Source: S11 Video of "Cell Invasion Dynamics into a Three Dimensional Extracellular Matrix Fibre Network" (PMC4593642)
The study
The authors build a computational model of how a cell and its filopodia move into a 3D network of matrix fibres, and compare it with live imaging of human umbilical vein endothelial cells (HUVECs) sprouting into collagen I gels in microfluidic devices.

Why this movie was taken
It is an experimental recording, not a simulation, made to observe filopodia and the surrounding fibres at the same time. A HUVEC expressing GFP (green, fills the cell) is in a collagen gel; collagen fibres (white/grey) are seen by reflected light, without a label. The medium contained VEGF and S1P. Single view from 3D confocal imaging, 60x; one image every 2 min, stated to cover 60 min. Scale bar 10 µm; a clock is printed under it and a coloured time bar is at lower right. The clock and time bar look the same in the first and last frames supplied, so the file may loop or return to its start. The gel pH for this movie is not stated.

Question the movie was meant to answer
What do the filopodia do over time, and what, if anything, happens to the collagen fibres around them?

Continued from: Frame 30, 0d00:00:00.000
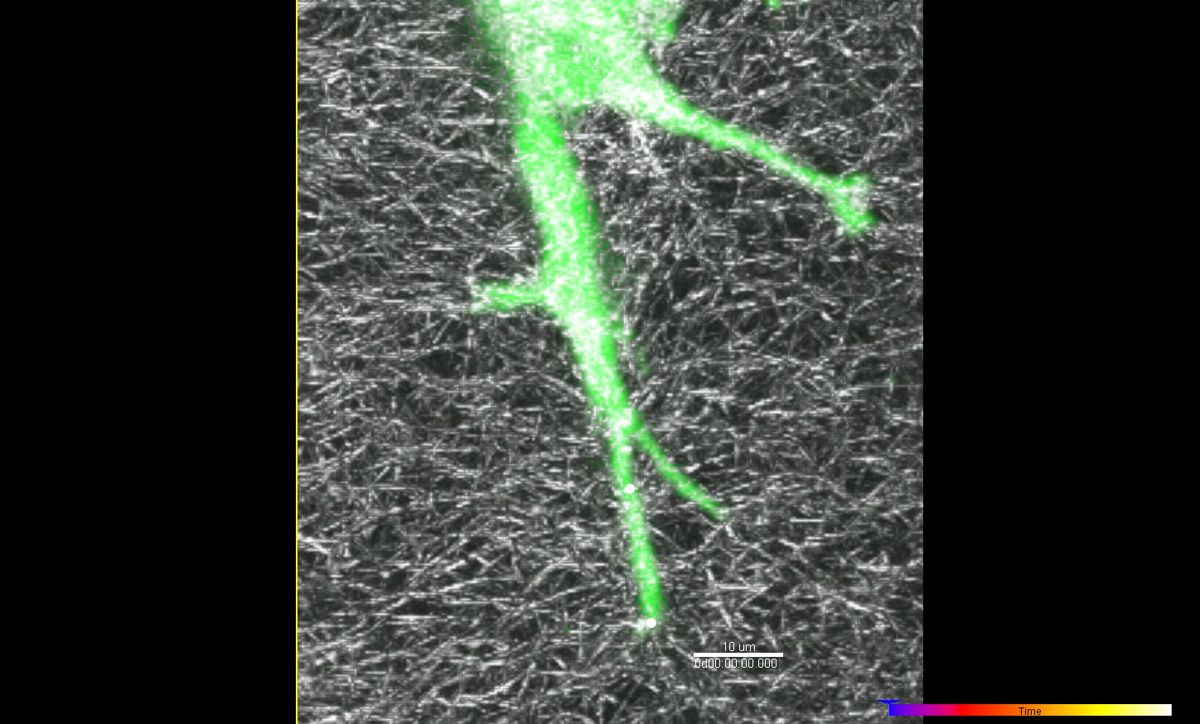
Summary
The endothelial cell explores the collagen through a cycle: a protrusion extends, fills with GFP-containing cytoplasm and draws nearby fibres toward it, then thins, lets go and withdraws as the fibres recoil. Actin assembly and myosin contraction probably drive this, but neither was labelled. From 0 to about 12 min, the trunk's side branch grew from 8 to 15 µm while the slender distal fork disappeared. By 20:50 the side branch was thinning and shortening, and the leading tip had pulled back about 3 µm and splayed into a fan. The branch was almost gone by 29:09.

The separate arm drained by 37:29 and snapped back about 12 µm by 41:39. It regrew as a broad lobe by 45:49, sent out a narrow process by 54:09 and had thickened by 58:19. Meanwhile the leading tip slipped back, about 7 µm overall, and the trunk slimmed. The net result was retraction, with active turnover but no lasting advance. The final return to time zero is a loop.

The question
The movie answers both parts. Fine filopodia and thicker branches repeatedly extended and withdrew, with few tips holding position for long (0, 12:30, 20:50, 29:09 and 45:49). The collagen moved with them, by fractions of a micron and mostly near the tips, while pores kept their identity and distant fibres stayed within about 0.1 µm. Fibres crept 0.3–0.6 µm toward the side branch as it grew, then sprang back as it collapsed (20:50 to 25:00). Fibres beyond the separate arm jumped outward by about 0.6 µm, and up to about 1.2 µm, when it snapped back (41:39), then were drawn in again by 0.3–0.5 µm per 4 min step as it regrew (49:59 to 58:19). When the leading end gave way (54:09), fibres beyond it moved about 0.7 µm outward while those beside the trunk moved toward the cell body. A companion recording of the same side branch (S12) shows a marked fibre following the same in-and-out course, about 1.5 µm inward by 14:35. Such pulling and recoil fit known protrusion-driven traction (PMC2764386) and recoil after adhesion failure (PMC6414652). Depth changes may affect fibre detail, and force was not measured.

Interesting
1. The marked fibre ahead of the side branch in S12 started back outward at about 16:40, while the branch was still near full length and only its outer half had thinned. Loss of grip may therefore precede collapse. Confidence is low to moderate, from one branch. Imaging fibres, paxillin and actin every few seconds would test the order.

2. A bud re-formed near the lost side branch (37:29, 54:09). Residual adhesions, actin regulators or a local gap in the mesh may mark that site. Confidence is low to moderate, from one cell. Imaging paxillin and active Cdc42, and comparing recurrence with chance across many cells, would test it.

3. The leading end let go while the separate arm was filling and pulling (49:59 to 54:09), and the trunk's root dimmed (54:09, 58:19), perhaps through competition between arms for material or contractile load. The brightest GFP elsewhere stayed steady, so bleaching is unlikely, but a depth shift could produce the dimming. Confidence is low. Full-volume measurements, photoactivated GFP in the trunk and cutting one arm with a laser would test it.

